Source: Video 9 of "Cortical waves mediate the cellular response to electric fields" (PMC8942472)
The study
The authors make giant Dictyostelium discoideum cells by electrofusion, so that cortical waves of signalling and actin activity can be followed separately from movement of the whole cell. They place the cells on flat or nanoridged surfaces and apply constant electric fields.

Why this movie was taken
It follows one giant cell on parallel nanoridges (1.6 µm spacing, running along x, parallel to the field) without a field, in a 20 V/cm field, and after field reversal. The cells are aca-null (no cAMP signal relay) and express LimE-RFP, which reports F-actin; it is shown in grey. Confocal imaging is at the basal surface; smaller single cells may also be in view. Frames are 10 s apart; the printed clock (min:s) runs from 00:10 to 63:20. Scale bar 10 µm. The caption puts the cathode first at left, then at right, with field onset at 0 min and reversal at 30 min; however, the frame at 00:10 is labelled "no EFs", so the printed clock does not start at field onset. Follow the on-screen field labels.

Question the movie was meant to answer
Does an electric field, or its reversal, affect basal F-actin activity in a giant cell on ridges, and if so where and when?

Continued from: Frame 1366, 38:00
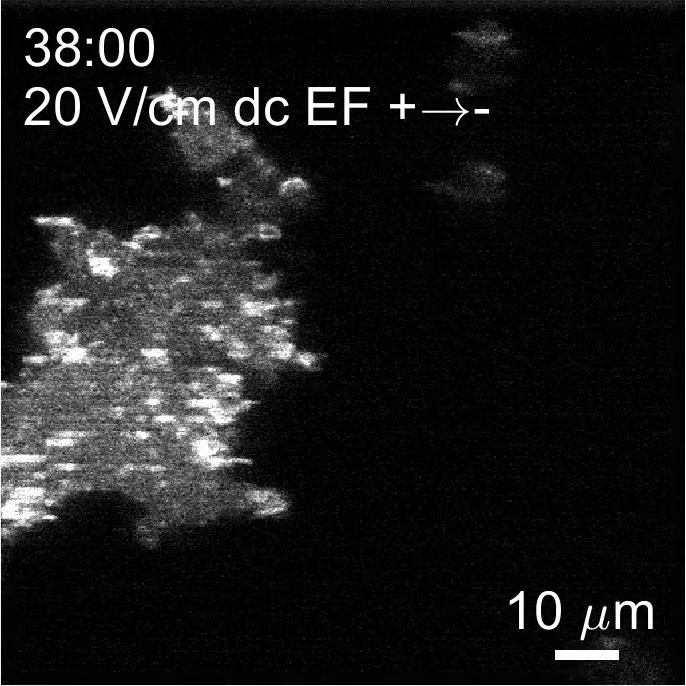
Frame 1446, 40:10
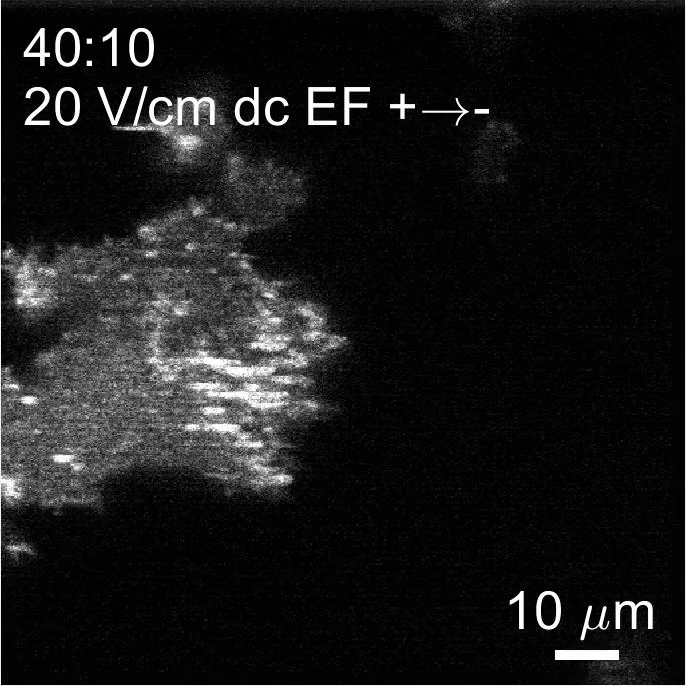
The giant cell's new front becomes its main site of actin assembly, as the formerly quiet notch fills in to join the lobe above with the cortex below. At 38:20 F-actin makes a dense strip along the notch. By 39:30 ridge-aligned streaks from this zone reach well into the interior, and by 40:10 they have thinned and lie mostly toward the cathode. The notch gains up to about 12 µm but the lobe tip only 3–4 µm, so the front again grows by recruiting lagging cortex, probably through excitation spreading between neighbouring sites.

The old front keeps losing ground. The lower anode patch fades after 38:20, leaving scattered spots by 40:10, while the smooth bay in the lower margin widens toward the cathode. At the upper anode corner, F-actin gathers in one patch that extends toward the anode. By 40:10 a dim cleft has opened beneath it, leaving the patch at the end of a narrowing arm, so this region is stretching away from the rest of the cell while it still assembles actin.

The upper cathode shoulder flares around 38:50, then quiets and gains little, so facing the cathode does not guarantee sustained activity.

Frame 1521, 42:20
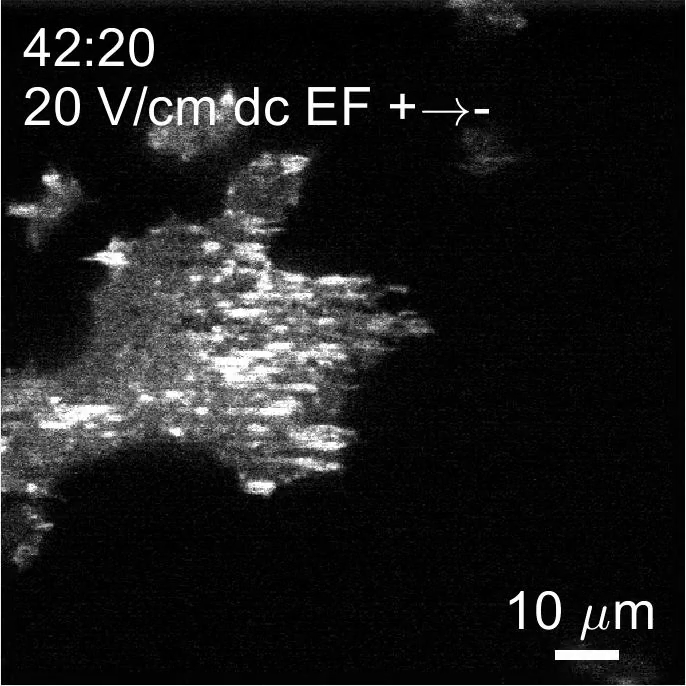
The giant cell now has a working front and rear in the new direction, about 12 minutes after reversal: it moves toward the cathode while most of its anode half withdraws. Ridge-aligned F-actin streaks fill the cathode half throughout, individual sites reshuffling between frames. The lobe tip gains about 13 µm at a fairly steady pace and the lower corner about 10 µm, so growth is no longer mainly by recruiting lagging cortex. Sustained forward progress probably reflects repeated local firing biased by the field and channelled by the ridges.

Behind the front, the upper anode interior stays almost free of streaks and its smooth margin pulls in by roughly 10 µm, probably under contraction. Part of the old front does not follow. Between 40:30 and 41:10 the arm joining the bright upper anode patch to the giant cell thins to a strand and parts, and the patch is left as a separate, still F-actin-rich piece. It had looked continuous with the cell's dimmer interior, so the cell has most likely torn off a fragment whose old polarity opposed the new front; a neighbour pressed against it is less likely.

Some opposing activity remains: a tuft points toward the anode from the upper margin, and the lower anode arm, narrowed as the bay deepens, flares with streaks at 42:20.

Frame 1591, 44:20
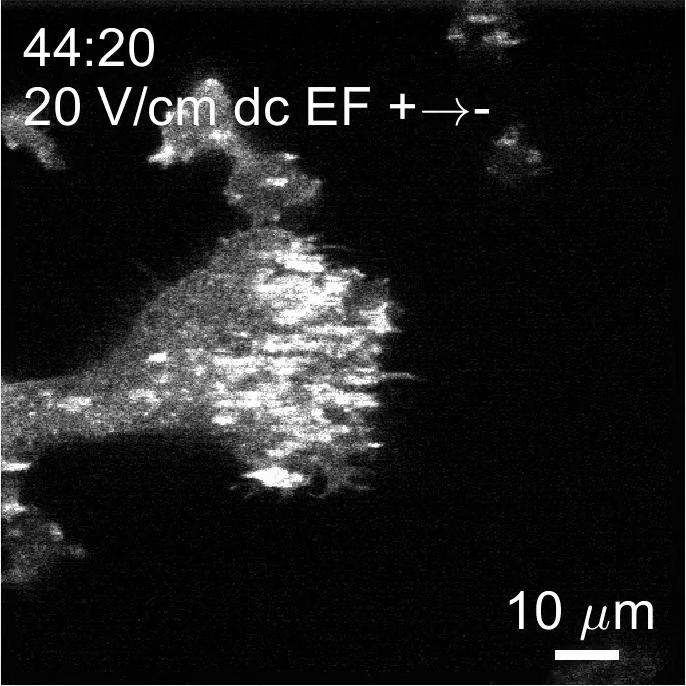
The giant cell consolidates its new polarity by merging a pointed lobe and lagging flanks into one broad cathode-facing front, with a quiet rear that narrows into a tail. The lobe stops advancing by about 43:00, dims and pulls back roughly 6 µm, while the margins on either side gain about 4–9 µm. Ridge-aligned F-actin streaks meanwhile spread up through the upper shoulder, and by 44:20 they form a dense zone across the cathode half. Individual streaks still reshuffle, so the field probably sets where the excitable network can fire, while local excitation and refractoriness decide which stretch protrudes.

The remaining opposing activity mostly fails. The anode-pointing tuft is lost by 43:00 and its corner retracts by more than 10 µm, leaving a fine thread, probably a retraction fibre. The upper anode margin becomes smooth and slanted, consistent with contraction. The lower anode arm keeps firing until about 43:50, then dims and narrows, though scattered spots persist.

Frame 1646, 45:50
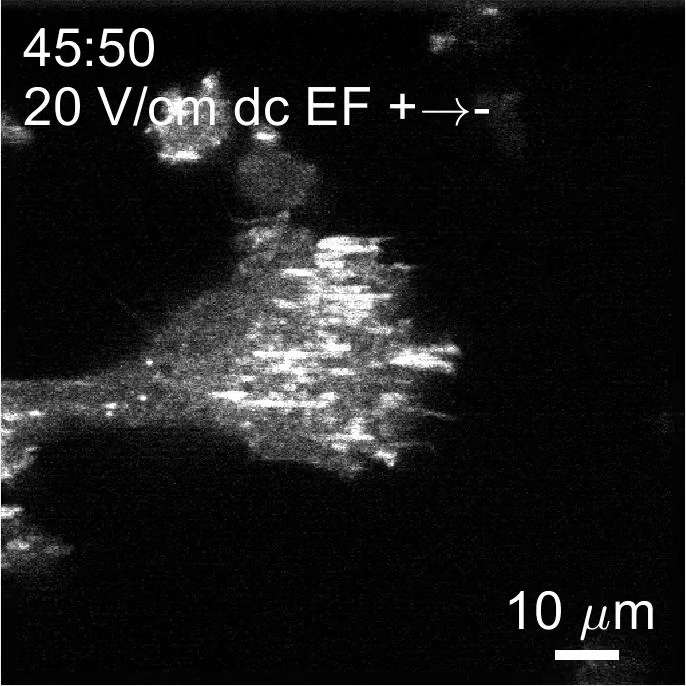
The giant cell now moves as one polarized unit: a broad F-actin zone drives the cathode side forward, while the anode half stays quiet and stretches into a thinner tail. Ridge-aligned streaks keep filling the cathode half until about 45:20, reshuffling between frames, so the field probably biases a region of excitable cortex and no single site is held on. The front gains about 4–8 µm along much of its breadth.

From 45:20 the activity thins into fewer streaks, and a narrow protrusion in the middle of the front grows, putting its tip about 10 µm ahead of the earlier margin. As after the earlier bursts, refractoriness or competition may be leaving only the strongest sites, this time at the front.

The rear loses more of its F-actin. Streaks in the tail shrink to small spots and it narrows from about 9 to 7 µm, and the bright lower patch disappears by 45:20 as that margin draws in and becomes smooth. The tail still reaches the edge of view, so its far end has probably not let go.

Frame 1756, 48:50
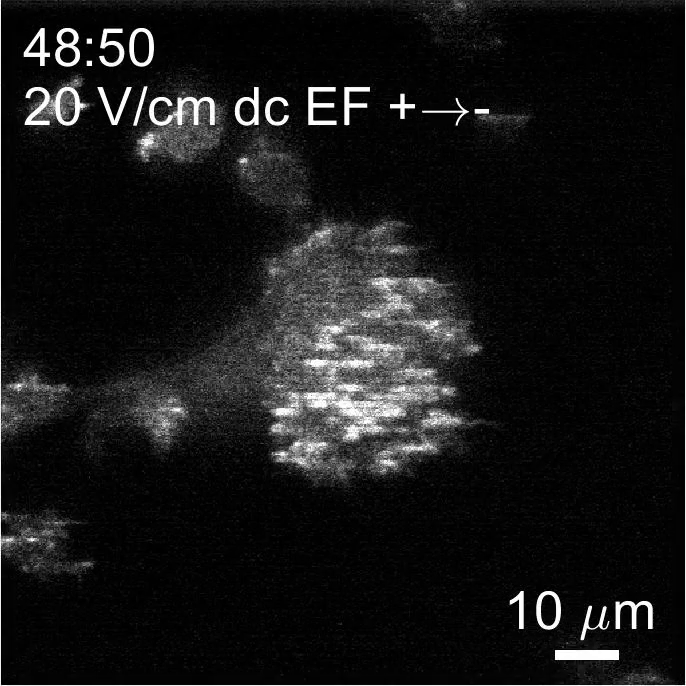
The giant cell replaces its narrow leading protrusion with one broad front, while its tail comes off the surface. The protrusion gains about 5 µm by 46:20, then loses its F-actin and draws back, so the sites I suggested were winning did not stay dominant. Instead, ridge-aligned F-actin streaks refire across the cathode half, densest around 46:50, and the flanks advance roughly 7 µm to form a rounded edge. Continued reshuffling of streaks fits a field-biased region of excitable cortex that fires repeatedly.

From 47:20 the tail dims and blurs, and by 48:50 its link to the material at the edge of view is barely visible at the base. It is probably lifting or detaching under tension; a focus shift may contribute, as the streaks also dim late.

The cell's polarity is still not absolute: the upper rear stays quiet, but from 48:20 streaks reach the lower rear edge of the attached body, and a small F-actin tuft strengthens beneath the tail, possibly a residual attachment or local firing.

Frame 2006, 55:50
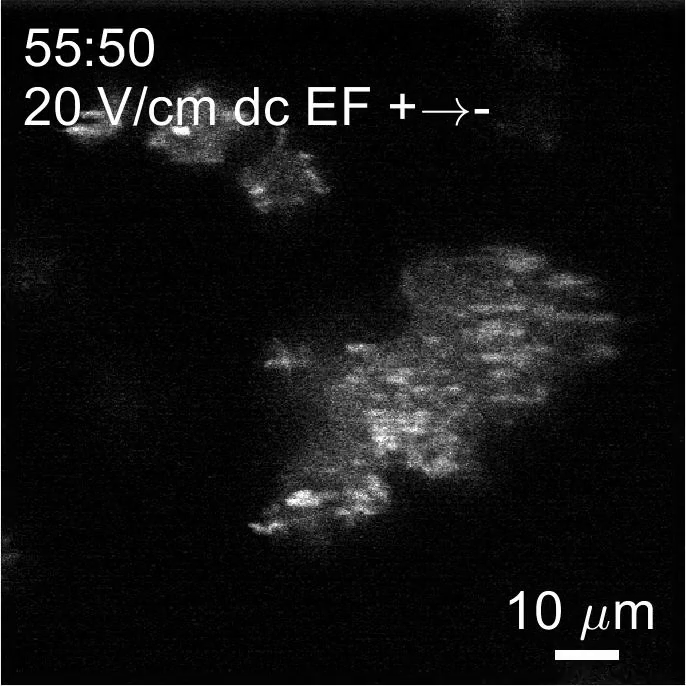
The giant cell breaks its link to the material behind it, and its actin network refires into the rear, yet the body still travels toward the cathode. Between 49:10 and 49:50 the thin tail link parts, leaving F-actin-rich material at the edge of view, probably a piece of the cell. By 50:00 ridge-aligned F-actin streaks fill most of the attached base, including a dense patch at the root of the tail. Through 52:20 this lower rear lobe spreads toward the anode and meets a small dim piece lying behind it.

The front gains about 20 µm, mostly after 51:10. The upper rear margin draws in smoothly, leaving the cell slanted. From 52:40 only strands join the small dim piece to the rear; they part by 53:50 and it stays behind, either another fragment or a small cell. The lower rear of the body itself withdraws only about 6 µm between 53:30 and 54:40. These breaks suggest that traction and contraction overcome the link before all the old attachments release.

From 53:30 the lower rear looks brightest, but against local background F-actin streaks cover the front and rear halves about equally. Directed movement therefore does not require more F-actin at the front; probably protrusion there succeeds while rear activity fails to hold ground. By 55:50 a notch cuts the lower margin. The front looks dimmer there, but brightness has generally fallen toward that end of the field, so this alone need not mean less F-actin.

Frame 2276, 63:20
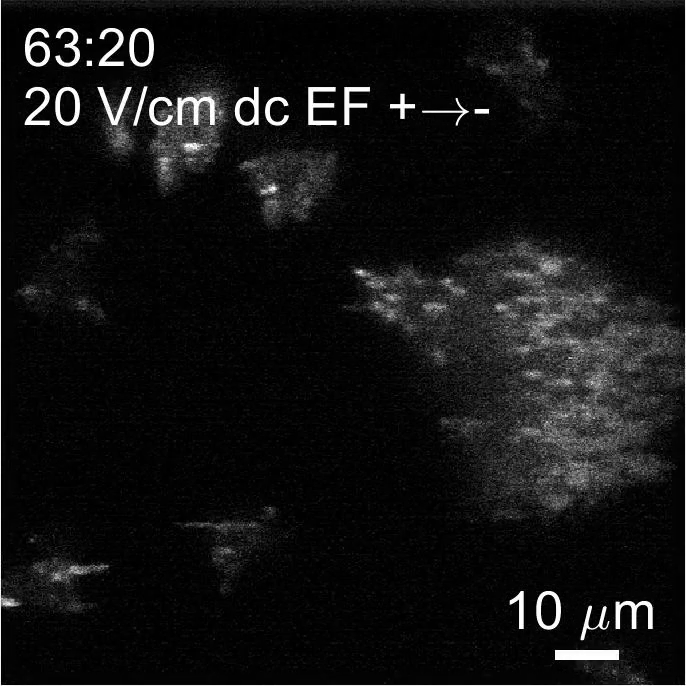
The giant cell ends the movie with a broad front toward the cathode and a rear that finally lets go, more than half an hour after reversal. The notch fills by 57:00, and the lower front then swings forward roughly 30 µm, straightening the slanted cell until its front reaches the edge of view.

Rear activity narrows to two corners. By 59:30 F-actin patches mark these horns around a dim, concave margin, perhaps local firing or remaining attachments. The lower corner flares at 60:50, then withdraws; overall it retracts about 30 µm. The upper corner flares at 62:10 but recedes only about 13 µm, leaving a pointed tail with small spots. Meanwhile, ridge-aligned streaks fill the cathode half at 62:10 and remain widespread, though dimmer, at 63:20.

In this cell, reversal therefore redirected basal actin activity gradually and region by region. Probably the field biases where the excitable network fires, while old polarity and adhesion delay whole-cell turning.

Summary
This giant Dictyostelium cell behaves like an excitable actin network: ridge-aligned F-actin streaks fire, fade and refire across its base. Without a field (00:10 to 04:50), streaks appear at both ends and inside, with a modest, fluctuating left bias. The field label, cathode at left, appears at 05:00. The cell first stretches toward the cathode while its anode half stays at least as active, then the anode end releases after 18:10. By 25:30 it has a protruding, F-actin-rich cathode side and a quieter, retracting anode side.

After reversal at 30:00 the old front stays active. A tuft on the new cathode side grows into a front while the old front fades region by region, refiring at 34:40–35:30. By about 42:20 the cell moves toward the new cathode. It sheds pieces on the way: the upper anode corner parts at 40:30–41:10 and the tail link at 49:10–49:50. Its remaining rear withdraws by 63:20. Probably the field biases where the network can fire, while local excitation, refractoriness, old polarity and adhesion set the timing.

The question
Partly, with good support for a directional effect on movement and weaker support for one on overall F-actin. The cell travels toward each cathode in turn. F-actin streaks follow for part of each period: they favour the cathode half from about 20 to 26 min (clearest at 25:30) and, after reversal, the opposite half from about 33 to 48 min (42:20). For most of the first 13 minutes of field, and again after about 49 min, the anode half has as many streaks or more. The first hint on the new cathode side comes within 40 s of reversal, but a working front takes about 12 minutes.

The evidence is limited by one cell, an initial left bias, a short no-field period, uneven field brightness and abrupt image changes at 05:10, 26:00 and 30:10. Signalling was not imaged, so the movie cannot show how the field acts.

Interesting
1. The new front arises from former rear cortex while the old front still fires (32:10–35:50). Old polarity may be a local memory that outlasts the field. I am confident of the coexistence, less of the memory. In neutrophil-like cells, clusters of actin waves on ridges parallel to the field also responded independently to reversal, and on ridges across the field new waves nucleated apart from the old front (PMC9092214). Image PIP3 or Ras activity with myosin II through repeated reversals, and vary the time before reversal.

2. The cell loses pieces as it turns: an F-actin-rich part of the old front (40:30–41:10) and material at the end of the tail (49:10–49:50). In so large a cell, two opposed fronts may pull hard enough to tear it. The separations are clear; that both pieces belonged to this cell is likely, not proven. Use a membrane marker and a wider view, with traction measurements.

3. From about 49 min the cell travels toward the cathode with F-actin streaks about equally dense in its front and rear halves. Basal F-actin may therefore mark failed protrusion, adhesion or contraction as well as a front. The lack of front bias is fairly clear, its cause is not. Image Arp2/3, myosin II and an adhesion marker such as paxillin together.

The base-wide jump at 30:10 should not be read as a reversal burst: cells elsewhere dim and blur in that frame, and a companion giant cell on a flat surface shows no such jump in the first 20 s after its reversal.

